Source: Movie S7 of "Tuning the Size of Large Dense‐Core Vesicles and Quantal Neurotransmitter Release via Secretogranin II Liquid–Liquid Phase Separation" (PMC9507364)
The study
The authors work on secretogranin II (SgII), a protein found inside the large dense-core vesicles of mouse adrenal chromaffin cells. They ask how it behaves as a purified protein and whether this bears on vesicle size and transmitter release.

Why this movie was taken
Secretogranin III (SgIII) is a related protein known to bind SgII, and the authors tested it as a possible modulator. This is a test-tube experiment with no cells. Purified mouse SgII tagged with mCherry (red) was first incubated with calcium for about 3 min to form droplets, then excess purified SgIII was added. Only the red SgII-mCherry signal is shown, in a single panel, by confocal microscopy at 25 °C. The printed clock runs from 0 to 11 s over 12 frames, about 1 s apart. The exact moment of addition relative to 0 s and the exact protein amounts are not stated for this movie. Scale bar 20 µm.

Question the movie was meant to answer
What effect, if any, does adding SgIII have on SgII-mCherry droplets over time?

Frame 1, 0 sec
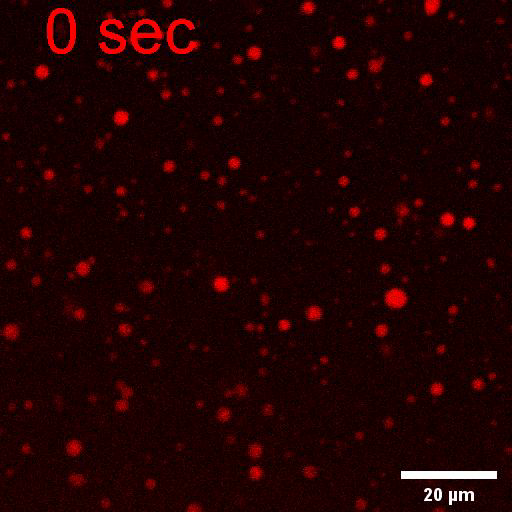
SgII-mCherry has separated into a protein-rich phase: calcium has driven the purified protein to condense into many discrete round bodies, leaving the surrounding solution depleted and nearly dark. SgII is an acidic granin, and calcium probably screens and bridges its negative charges so that weak, multivalent contacts between molecules win over solubility. A related granin, chromogranin B, needs its acidic patches to form droplets with calcium in the test tube, although in cells mildly acidic pH is its trigger and calcium is dispensable (PMC9526250). Such condensation could help pack the dense core. SgIII binds SgII and is thought to link granin aggregates to membrane cholesterol (PMC6780385), so it could act as a partner inside the droplets or compete for the contacts that hold them together. Since SgIII is unlabelled, only SgII's response will be visible.

At 0 s the condensates are plentiful, mostly about 1–3 µm across, with one near 4.5 µm, far larger than a real vesicle. Their round outlines suggest a liquid state, though a single frame cannot prove fluidity. A few touch, which could be early fusion or chance overlap. The solution is about a third brighter at the lower edge than at the upper, while the larger droplets there are dimmer. Uneven illumination would shift both the same way, so SgII may already be leaving droplets there, or the focus may be tilted.

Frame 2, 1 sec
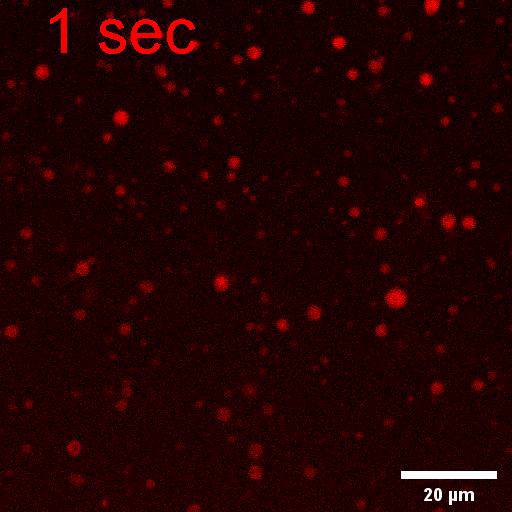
SgII-mCherry is starting to leave the condensates, so the balance that held it in the dense phase appears to be tipping back toward solution. Most droplets dim within this second, by roughly 15–40%, while the surrounding solution brightens by about 15%. That pairing suggests released protein, since bleaching alone would not raise the solution signal. Larger droplets keep nearly their full diameter, so they are losing density before they shrink. Small and large droplets lose about the same fraction, so surface-to-volume ratio does not yet set the pace; small ones come closest to the background mainly because they started dimmer.

One droplet near the lower left now has a dim core inside a brighter rim. This is probably a pocket of dilute phase opening within it, as occurs in other dissolving condensates (PMC10275875). Fading is strongest in the lower part of the field, perhaps because SgIII reaches it first or because the scan records it later. SgIII may be competing for SgII–SgII contacts or sequestering calcium, but dilution by the added solution would look similar.

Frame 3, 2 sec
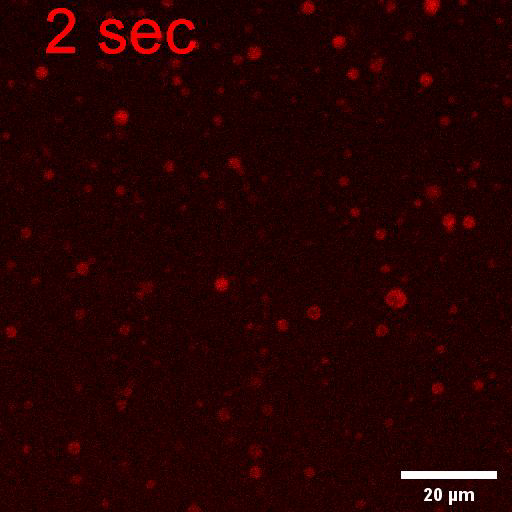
SgII-mCherry keeps passing from the condensates into solution, and the loss now reaches droplets across the whole field, including the upper part that had stayed brighter. This favours a delay in SgIII arrival or in scanning over a lasting local difference. The largest droplet keeps its roughly 4.5 µm outline but now has a mottled, dimmer interior inside a brighter rim, and a mid-sized neighbour looks similar. Material is therefore thinning inside the droplets, perhaps because SgIII or a changed calcium balance weakens SgII–SgII contacts throughout the dense phase, rather than only peeling protein from the surface.

The lower-left droplet no longer shows its clear hollow, so that pocket either closed or was partly noise. Several small droplets fade toward the background, but others shift by a few micrometres while the larger ones stay put, so some disappearances are probably drift out of focus. Dilution remains possible.

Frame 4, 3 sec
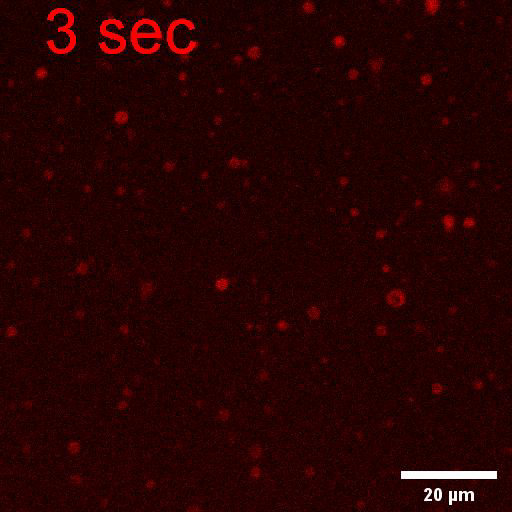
The largest SgII-mCherry condensate has now hollowed out: the mottling of a second ago has resolved into a distinct SgII-poor core inside a brighter shell, and its outline has drawn in slightly, to about 4 µm. Dissolution from the surface alone would leave the centre brightest, so the dense phase is probably separating internally. If SgIII or a change in calcium shifts the balance faster than SgII can diffuse out, SgII-poor fluid can collect inside as a vacuole, as other condensates do under sudden change. Unlabelled SgIII could instead fill the core and displace SgII; this channel cannot distinguish the two.

The mid-sized neighbour is more evenly dim, so its earlier rim was not a lasting hollow. Elsewhere SgII keeps leaking out: many droplets dim modestly and the solution brightens slightly, while several bright, compact droplets change little. Some small droplets are still drifting, so not every loss is dissolution.

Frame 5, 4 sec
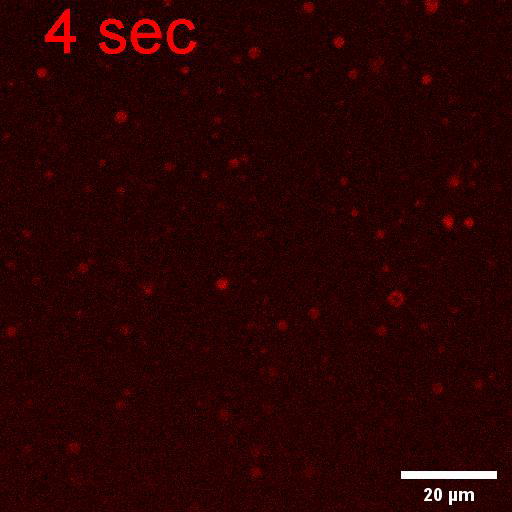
SgII-mCherry keeps dissolving, and droplet size now begins to matter: in the upper and middle field smaller condensates lose a larger share of their signal, while some larger compact ones there dim only a little. In the lower field small and large lose alike, about a third in this second. Small droplets have more surface per volume, so they should empty first. Ostwald ripening would also consume small droplets, but it should feed the large ones, and none clearly grows here while the solution brightens again, so a general shift toward solubility fits better.

The hollow in the largest condensate persists, with a darker core, but the whole droplet contracts from about 3.7 to 3.3 µm across at half height and loses nearly a third of its SgII signal. Its persistence for a second interval makes noise unlikely and supports a real SgII-poor interior, probably a vacuole not yet vented through the shell.

A touching pair in the upper centre has moved slightly apart, so those droplets had not fused. A few faint bodies become sharper, probably by drifting into focus rather than by new condensation. Neither SgIII binding nor dilution is excluded.

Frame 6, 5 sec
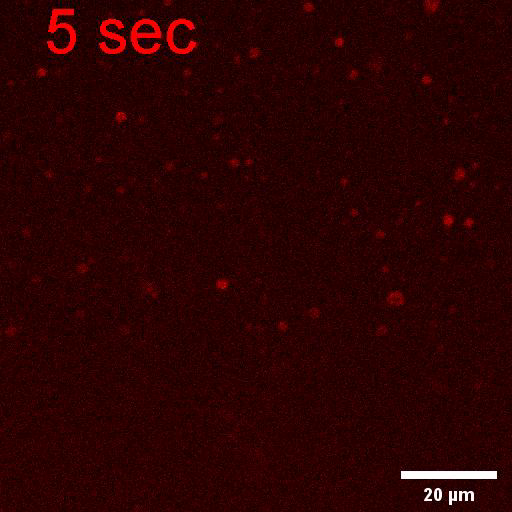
SgII-mCherry condensates have abruptly vanished across the lower third of the field. Even mid-sized droplets about 2–2.5 µm across drop to the level of the solution there, while many above remain. Size alone cannot explain this loss, because similar droplets survive higher up. First contact with SgIII cannot explain it either: droplets here and above have been losing SgII since 1 s, and these had already lost about 70% of their peak signal. The dissolving condition is therefore probably earlier or stronger in this region, and the droplets have now passed the point below which the dense phase cannot hold. A change partway through a top-to-bottom scan could also make the boundary; in that case the upper droplets should all go next. The solution brightens further, as expected if SgII is dispersing, but a sudden focus shift could also remove droplets from view.

In the upper part, SgII continues its slower loss, with several small droplets fading. The largest condensate keeps its rim and a width of about 3.3 µm at half height, but its hollow is less clear and its outline slightly flattened, perhaps as the shell softens or the droplet tilts. No contents are seen venting.

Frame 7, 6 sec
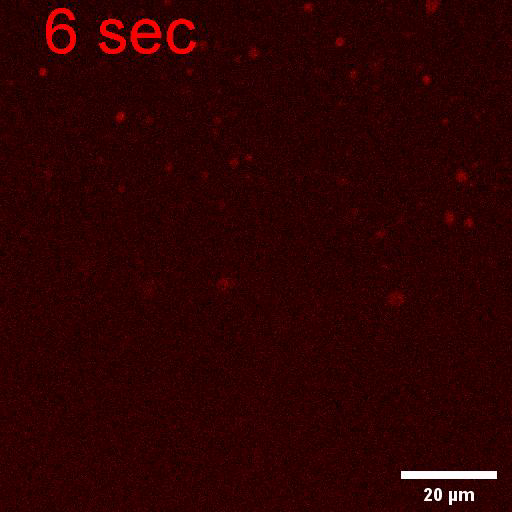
SgII-mCherry droplets are now collapsing further up the field. The cleared zone takes in much of the middle band, where many droplets about 2 µm across that were distinct a second ago have dropped to the level of the solution. Many upper condensates remain, although several have dimmed. This weakens the idea that the whole sample changed partway through a scan. The boundary has moved roughly 10–20 µm in this second, but it is not a front of first contact, because the upper droplets have been losing SgII for seconds already. A gradient in SgIII or in another dissolving condition, strongest below, would make droplets cross their limit in this order.

Within the affected band, the largest condensate outlasts its smaller neighbours, as expected if it has more SgII to lose. Its rim and hollow have merged into a dim, soft-edged disc still about 3.3 µm wide at half height, so the shell has probably loosened and SgII has mixed into the core. A once compact, bright droplet near the centre has also become dim and diffuse, consistent with SgII spreading outward, though defocus could contribute. Dilution or calcium loss could form the same gradient, so SgIII binding remains unproven.

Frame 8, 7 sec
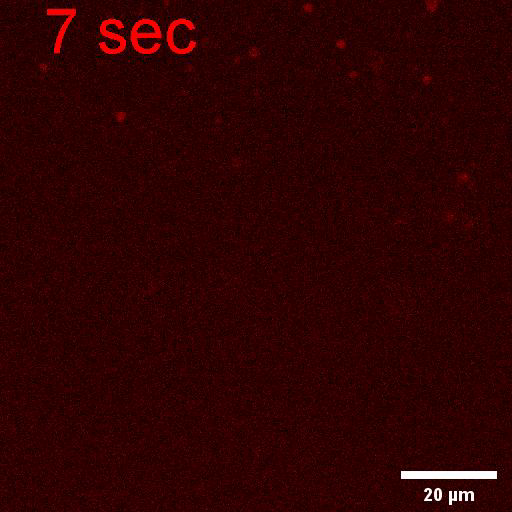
SgII-mCherry is now dissolving well into the upper field, and the largest condensate has gone. Its dim disc, about 3.3 µm wide at half height a second ago, has fallen to the level of the solution, with no small bright remnant. That fits SgII thinning throughout the droplet until the dense phase could no longer hold together, although shrinkage faster than the one-second interval could be missed.

The cleared zone has advanced roughly another 15–20 µm. Many small droplets in the upper left are lost, while a few brighter ones on the right persist dim and blurred. The best survivors lie along the top and at one upper-left droplet about 2 µm across, which has lost only about a sixth of its signal in this second. Both the amount of SgII a droplet started with and its place in the field thus seem to set when it fails. Surviving droplets dim but stay within about 1 µm of their positions, so strong flow is probably not sweeping them away, unless they are stuck to the glass. A graded supply of a dissolving agent, from below the field or from above at a slant, fits. SgIII could be that agent, but loss of free calcium would look the same.

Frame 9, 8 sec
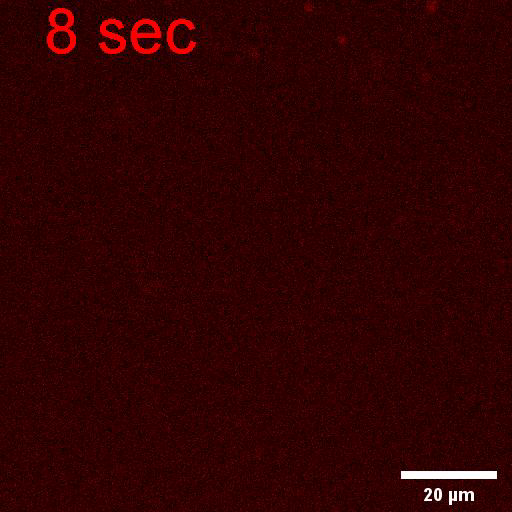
SgII-mCherry has now almost completely returned to solution, with about three dim condensates and a few fainter traces left along the top of the field. The right-hand droplets that outlasted their neighbours a second ago have gone, so their survival was a delay rather than resistance. A compact upper-left droplet about 2 µm across has faded to a barely detectable haze within about 1 µm of the same spot, which suggests SgII thinned out in place instead of the droplet being carried away, although defocus could look similar.

The cleared zone has advanced roughly another 20–30 µm without slowing. Diffusion from one edge should slow with distance, but droplets here began losing SgII at 1–2 s, so this boundary marks where droplets finally fail, not where the agent first arrives. A gradient that steadily levels across the field could produce it. The solution signal still rises, by 2–3% in this second, although the droplets left in this plane hold too little SgII to supply that. SgII is probably also arriving from droplets dissolving above or below the focal plane, though a drifting detector level is possible. Excess SgIII probably weakens the contacts between SgII molecules, but without a buffer-only control here, dilution or calcium loss remains possible.

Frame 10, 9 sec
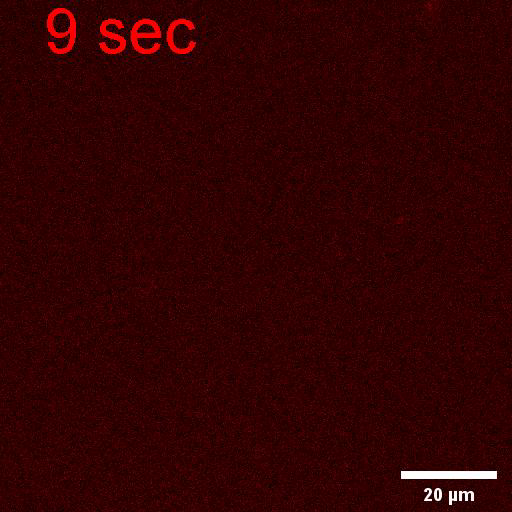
SgII-mCherry has now almost entirely left the condensed phase. Of the three dim droplets left along the top edge, two have gone or are at the limit of detection, and the third, on the right, is a faint haze at the same spot. The dissolving condition has therefore reached the last part of the field, and no sizeable droplet proved resistant. Such quick, near-complete loss suggests that SgII was still held by weak, reversible contacts after its roughly 3 min with calcium, rather than having aged into a gel or aggregate.

A faint speck about 1–2 µm across stands out in the cleared right-hand region. It is not new: a small body has sat at this spot since 0 s and faded early, and it has been nearly steady since about 5 s. It is probably a remnant of that droplet, and no sign of recondensation.

The solution brightens by another 3%, although almost no SgII is left in droplets here to release, so SgII probably still mixes in from outside this plane. A focus shift across a tilted sample could also clear droplets progressively, but the hollowing and the rising solution signal favour dissolution. SgIII binding remains the likely cause, though still unseparated from dilution or calcium loss.

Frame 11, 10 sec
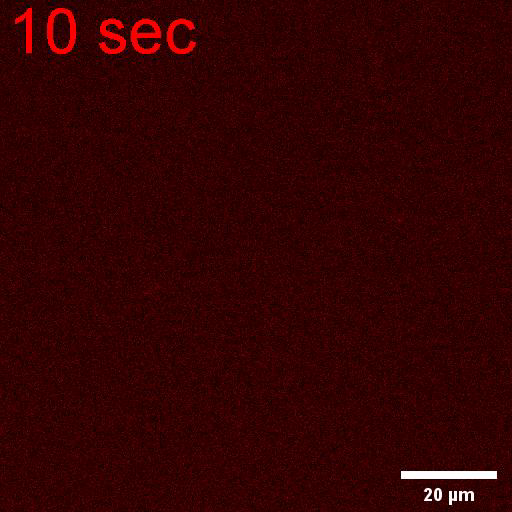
SgII-mCherry now appears dispersed: the last haze at the top right has sunk to the level of the solution, and no droplet has re-formed. The solution is nearly even across the field, in contrast to the brighter lower edge at 0 s, so released SgII has largely mixed. Its signal rises by another 3% although no droplets remain in this plane to feed it. SgII may still be spreading in from droplets dissolving at other depths, or the detector level may be drifting. Under these conditions SgII seems to be below the concentration it needs to condense, whether because bound SgIII blocks SgII–SgII contacts or because free calcium or protein has been diluted.

The faint speck on the right is still at the same spot and about as strong as a second ago. A second, more diffuse trace lies left of centre, where a droplet about 3 µm across stood at 0 s. Both are clearer than random noise in the solution and are probably small SgII remnants, perhaps stuck to the glass. The lack of recovery argues against a brief disturbance, but one second is too short to show that the dispersed state is stable.

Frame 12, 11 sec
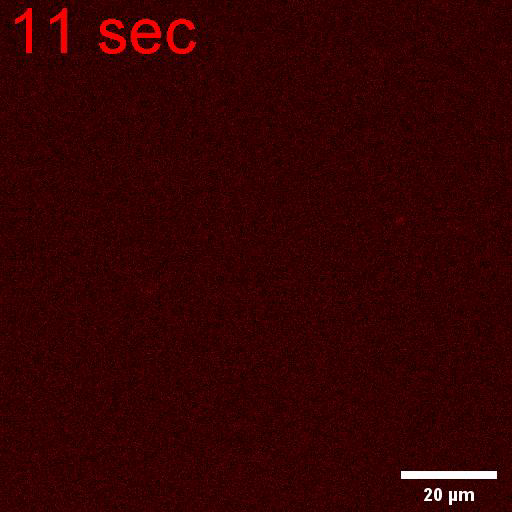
SgII-mCherry stays dispersed, and no droplet re-forms anywhere in the field, so the shift toward solubility has held for about two seconds since the last upper droplet faded. The solution is even but still brightens by about 3%, and its displayed signal is now about twice that at 0 s. The redistribution of SgII has therefore not visibly reached a plateau. Much of the rise must come from somewhere other than the droplets seen in this plane, probably from droplets dissolving above and below it, unless the detector level drifted.

The faint speck on the right, present at its spot throughout, is slightly clearer now, and the more diffuse trace left of centre also persists. They are most likely tiny SgII remnants or aggregates stuck to the glass, and too small and isolated to signal recondensation.

Over 11 s, then, calcium-induced SgII condensates were lost almost completely after SgIII addition, consistent with SgIII opposing SgII self-association. Binding itself was not seen, and dilution, calcium loss or a focus change would need a buffer-only control and labelled SgIII to exclude. Whether SgIII does this inside real vesicles cannot be judged here.

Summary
Calcium probably condenses SgII-mCherry by screening and bridging its acidic charges, so that many weak contacts hold a dense phase apart from solution. At 0 s this phase forms many round droplets, mostly 1–3 µm and one about 4.5 µm, and the solution is already brighter at the lower edge. From 1 to 4 s droplets across the whole field lose SgII, large and small at a similar pace at first, and the condensed signal in this plane falls by about three quarters. The largest becomes mottled at 2 s, hollow by 3 s and filled again but dim at 6 s, as if SgII-poor fluid collects inside faster than SgII can escape. From 5 s droplets fail completely in an order that runs up the field: lower third at 5 s, much of the middle at 6 s, most of the upper part by 7–8 s. Since the upper droplets had been dissolving all along, this suggests a graded dissolving condition rather than a front of first contact. By 10–11 s SgII is almost wholly dispersed, with no re-formation. The solution signal rises throughout, to about double, and has not levelled by 11 s. Rapid loss implies that the contacts had not hardened into a gel. In vesicles, comparable control of SgII condensation could affect core packing, but this movie does not test that.

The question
After SgIII addition, SgII-mCherry droplets dissolve almost completely within about 10 s. Compare 0 s with 3 s (dimming, hollowing, brighter solution), 6 s (lower half largely cleared), 8 s (about three dim droplets) and 11 s (none beyond two faint remnants). The paper's other movies help: droplets without an added agent persist for over 200 s of imaging, which argues against bleaching or spontaneous loss, and 1,6-hexanediol needs minutes. The movie still answers only partly, because SgIII is unlabelled, no pre-addition frame is identified, and no buffer-only addition is shown. Dilution, calcium loss or a focus shift could contribute, although the rising solution signal and hollowing favour true dissolution. Competition by SgIII for SgII–SgII contacts is plausible but unseen.

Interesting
1. The largest droplet hollows, and two smaller ones show a rim for a single second, whereas some compact upper droplets shrink and keep a bright centre until 6 s. Droplets in the hexanediol movie dim over minutes with the centre staying brightest, so hollowing may mark fast destabilisation; enzyme-digested DNA droplets also form vacuoles (PMC10275875). I am fairly sure of the largest hollow, less sure of a size rule. Fast three-dimensional imaging with labelled SgIII would show whether SgIII fills the core.

2. Final collapse spreads up the field at roughly 10–30 µm per second, although loss began everywhere by 1–2 s. This might reveal a sharp solubility threshold crossed along a gradient of SgIII or calcium. The order is clear, its cause is not. Tracer dye, a calcium indicator and a graded SgIII series with buffer controls would separate these.

3. The solution keeps brightening after the droplets in this plane have gone, by far more than they could supply. Droplets dissolving at other depths are the likely source, but detector drift is possible. Imaging the full depth for longer, with a fluorescent standard, would tell.

4. Two faint remnants persist at 9–11 s where bodies lay at 0 s. A small SgII fraction may have aged or stuck to the glass. Confidence in their presence is fair, in their nature low; longer imaging, photobleaching recovery and passivated glass would help.

